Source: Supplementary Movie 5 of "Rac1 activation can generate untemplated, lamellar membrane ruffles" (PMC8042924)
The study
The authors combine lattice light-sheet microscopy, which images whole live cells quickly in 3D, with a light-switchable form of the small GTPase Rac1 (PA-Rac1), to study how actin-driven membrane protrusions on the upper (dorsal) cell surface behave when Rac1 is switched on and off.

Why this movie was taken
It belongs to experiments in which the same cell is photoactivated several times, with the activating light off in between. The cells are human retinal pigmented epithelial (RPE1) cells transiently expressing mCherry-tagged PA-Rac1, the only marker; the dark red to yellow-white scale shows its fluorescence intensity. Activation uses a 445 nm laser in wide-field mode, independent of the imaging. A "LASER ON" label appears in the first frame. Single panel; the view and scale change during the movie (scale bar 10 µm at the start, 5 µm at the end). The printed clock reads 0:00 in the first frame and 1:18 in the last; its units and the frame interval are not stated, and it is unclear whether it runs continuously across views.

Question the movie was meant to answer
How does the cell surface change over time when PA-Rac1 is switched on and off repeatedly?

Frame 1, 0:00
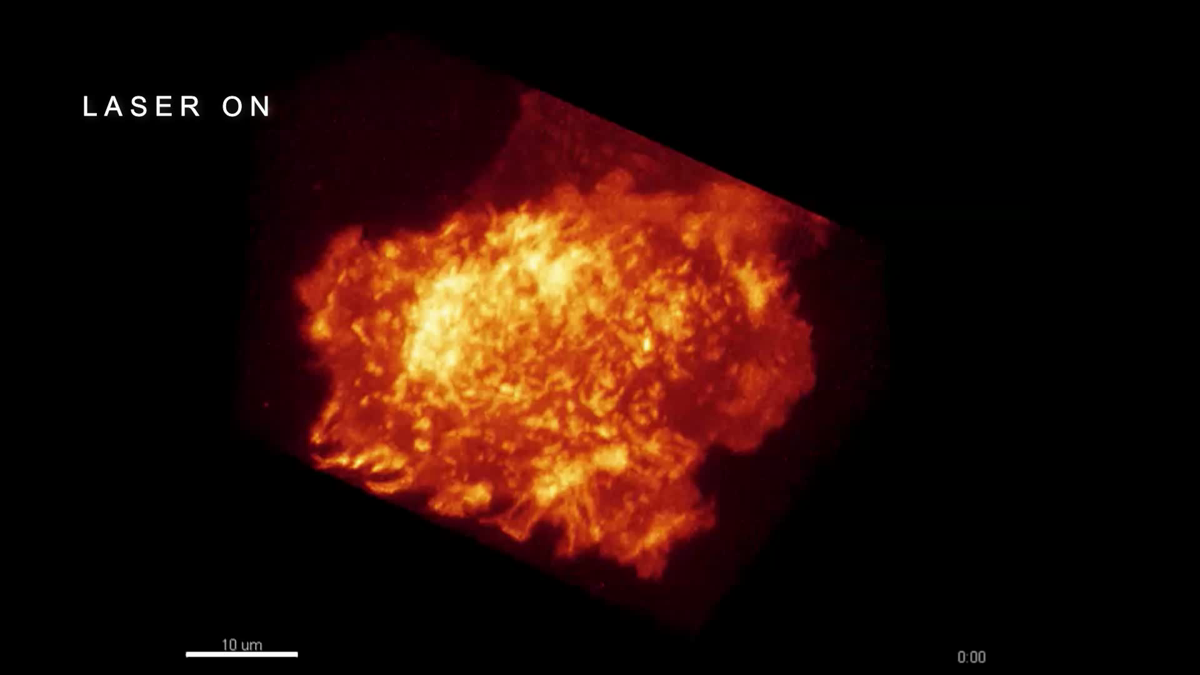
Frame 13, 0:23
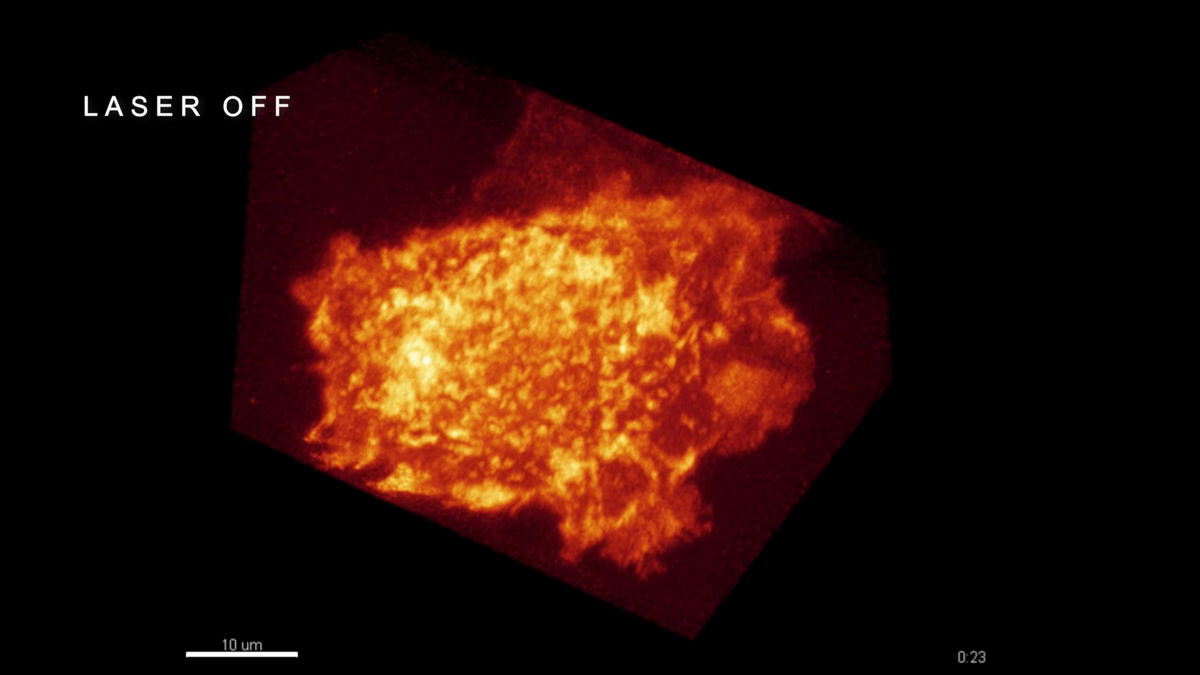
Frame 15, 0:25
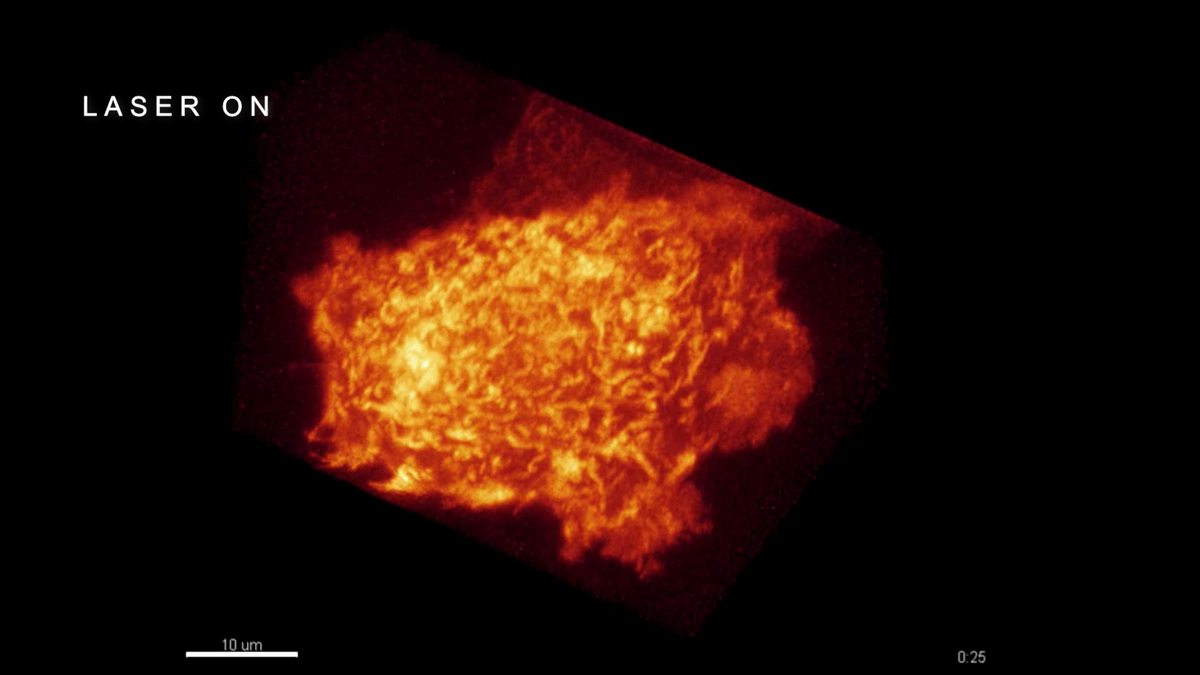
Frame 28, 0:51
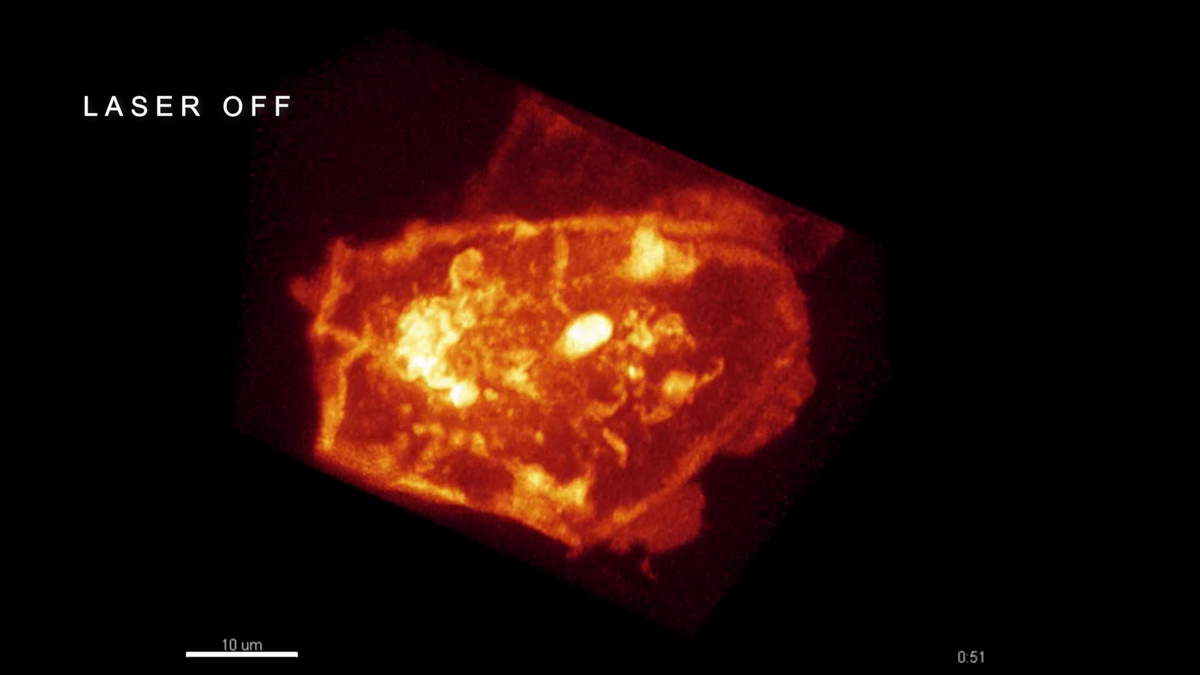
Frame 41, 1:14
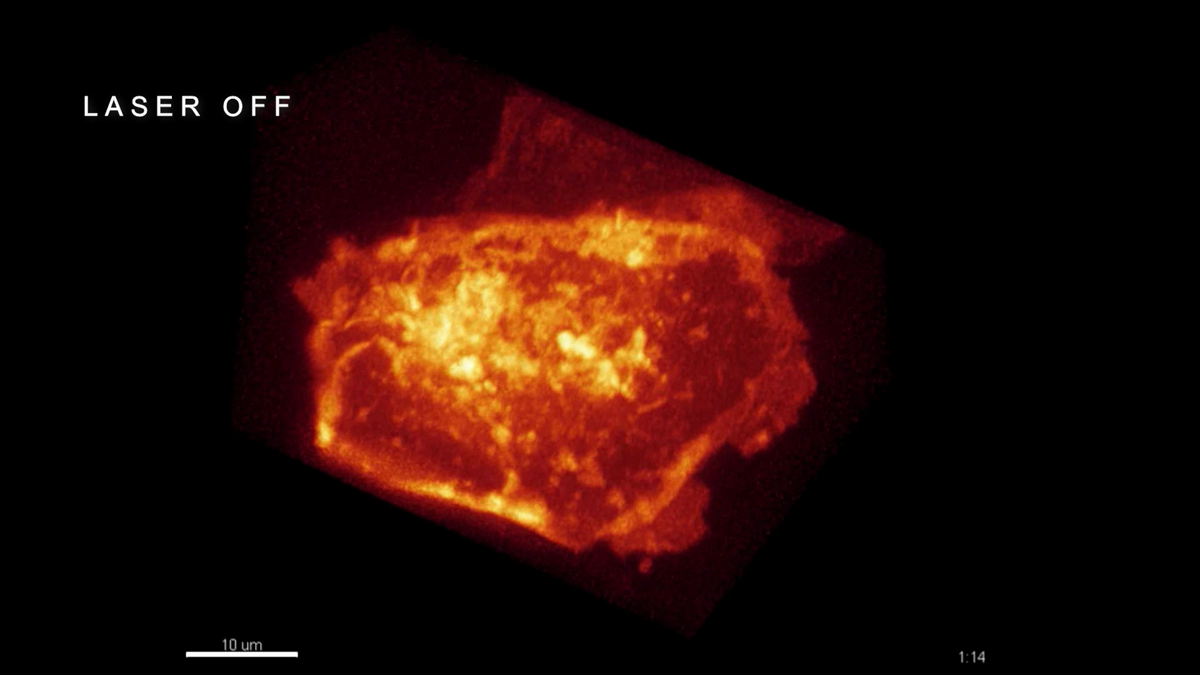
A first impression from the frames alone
Ruffles coarsen under continued activation: many short folds become a few long ridges. Seen: dense short folds at 0:25 become long winding ridges with smooth membrane between them by 0:29-0:33, while the light is on by the first view's label. One side-flank ridge reaches about 10 µm. Activation was wide-field, so no light pattern set the spacing. Inference: this resembles a coarsening pattern, in which neighbours fuse or large ruffles outcompete small ones for membrane, WAVE or Arp2/3. Rac1 activation would then set a changing length scale rather than only an amount of ruffling.

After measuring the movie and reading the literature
Light-switched Rac1 turns short folds into ridges
In all three cells examined, switching Rac1 on with light was followed by short folds on the cell top giving way to long ridges, a change the source paper already describes as ruffles growing and merging; in the two cells measured, much of the increase in spacing came late in the light or after it was labelled off.

First, what could not be shown. No light-only control, dose series or actin inhibitor exists in these files, so cause is untested. The one mechanism test I could run, fusion against loss, was inconclusive: net merging late in the light (+0.011 per object-step) was about that of late darkness (+0.009).

What is seen is that short folds on the top of RPE1 cells gave way to long ridges after 3 of 4 labelled activations, in 3 of 3 cells: this movie, the Movie 3 file, and the Movie 2 file (by eye only). The exception is this movie's first labelled activation.

In this movie one ridge reached 13-14 µm. Ridge length per area first rose from 0.45 to 0.54 µm per µm2, then fell to 0.44 by the last ON frame and 0.31 by frame 22. But within the top view's ON label, segment number never dropped below its earlier range, and only frame 19's wavelength (2.56 µm) rose above it. The clear thinning-out begins at frame 20, labelled OFF above but still ON in the side view. 'Under continued activation' is therefore not secure here.

The Movie 3 file is cleaner, though it is one cell and one activation. From frame 125 of its light period, segments fell to 8.1-8.7 per 100 µm2 against 9.8-11.2 in the dark, and wavelength rose to 3.08-3.16 µm against 2.86-3.01. Spacing kept rising after OFF, to 3.36 µm at frame 149, and returned to 2.86 µm at the end. Against this, the number of segments over 4 µm overlapped between dark and light. Reversal makes bleaching, focus or compression poor explanations.

By eye, neighbouring pieces become one ridge and arms join. Growth, joining and loss probably all contribute, and contraction after switch-off likely dominates late in this movie. Resource competition remains a guess.

The source paper already reports the change: small ruffles becoming large sheets, puncta growing along their length, length set by laser power, and ruffles that 'grow and merge' (Figs 1g, 1h, 3a, 3b). The nearest outside papers opened are on colliding macrophage ruffles and microridges from actin puncta. What is left is a kinetic detail from one well-labelled cell: spacing continues to rise after the light is labelled off.

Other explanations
1. Competition for membrane, WAVE or Arp2/3. For: late-ON net loss of objects +0.024 per object-step (79 lost, 70 born). Against: net loss is -0.003 early in ON; in Movie 5 ridge density first rises; joining is visible. Untested, about 10% as the main driver.
2. Long ridges arise anew over persisting short folds. Against: smooth membrane appears between ridges and density falls. About 5% as the whole account; new ridges may contribute.
3. Contraction and collapse after switch-off. For: most of the measured spacing increase in Movie 5 follows the top-view OFF label, with bright clumps, and Movie 3's maxima come after OFF. Against: Movie 3 leaves its dark range during ON, and Movie 4 shows long ridges well inside ON. A real contributor, probably the main one for late Movie 5.
4. Compression, noise, scaling or focus. Against: reversal in Movie 3; frames 12 and 13 agree; fixed top view. About 3%.
5. Blue light itself, not Rac1. No light-only control in the paper or movies seen; the paper's Fig 1d (scanned 445 nm, no ruffles) argues only weakly against. Unexcluded, unlikely.

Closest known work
PMC8042924 (the source, opened): nearest; same cells, same change, described as growth and merging with power-dependent length. Left as new: only spacing against time and its continuation after the OFF label, measured well in one cell. PMC8355319 (passages opened): nearest outside paper; macrophage ruffles collide to form macropinosomes; no optogenetics or length scale. PMC6704121 (passages opened): zebrafish microridges from Arp2/3-dependent actin puncta, fusion discussed as possible; developmental hours, not minutes. PMC5916526, PMC8116050 (abstracts only): Rho-GTPase cluster competition. PMC5481797 (abstract only): bistable fronts in circular dorsal ruffles.

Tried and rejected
Naming: folders other5, other4 and other6 were opened as Movie 3, Movie 2 and Movie 4. The contents I call 'Movie 4' (labelled) are in folder other4, i.e. the file of Movie 2; the unlabelled sections I call 'Movie 6' are in folder other6, i.e. the file of Movie 4. Read those two names throughout this way: 'Movie 4' = Movie 2 file, 'Movie 6' = Movie 4 file. Whole-component ridge lengths were dropped because networks percolate. Event tracking did not separate ON from late dark, with threshold flicker and many near-duplicate frames, so real time resolution is coarser than the movie frame. The side-view trace in frame 73 took a wrong path. The Movie 2 file was not segmented because its view and zoom move. My first report gave Movie 3 times after OFF in seconds from an approximate 2.8 s per frame; these are now given as frames.

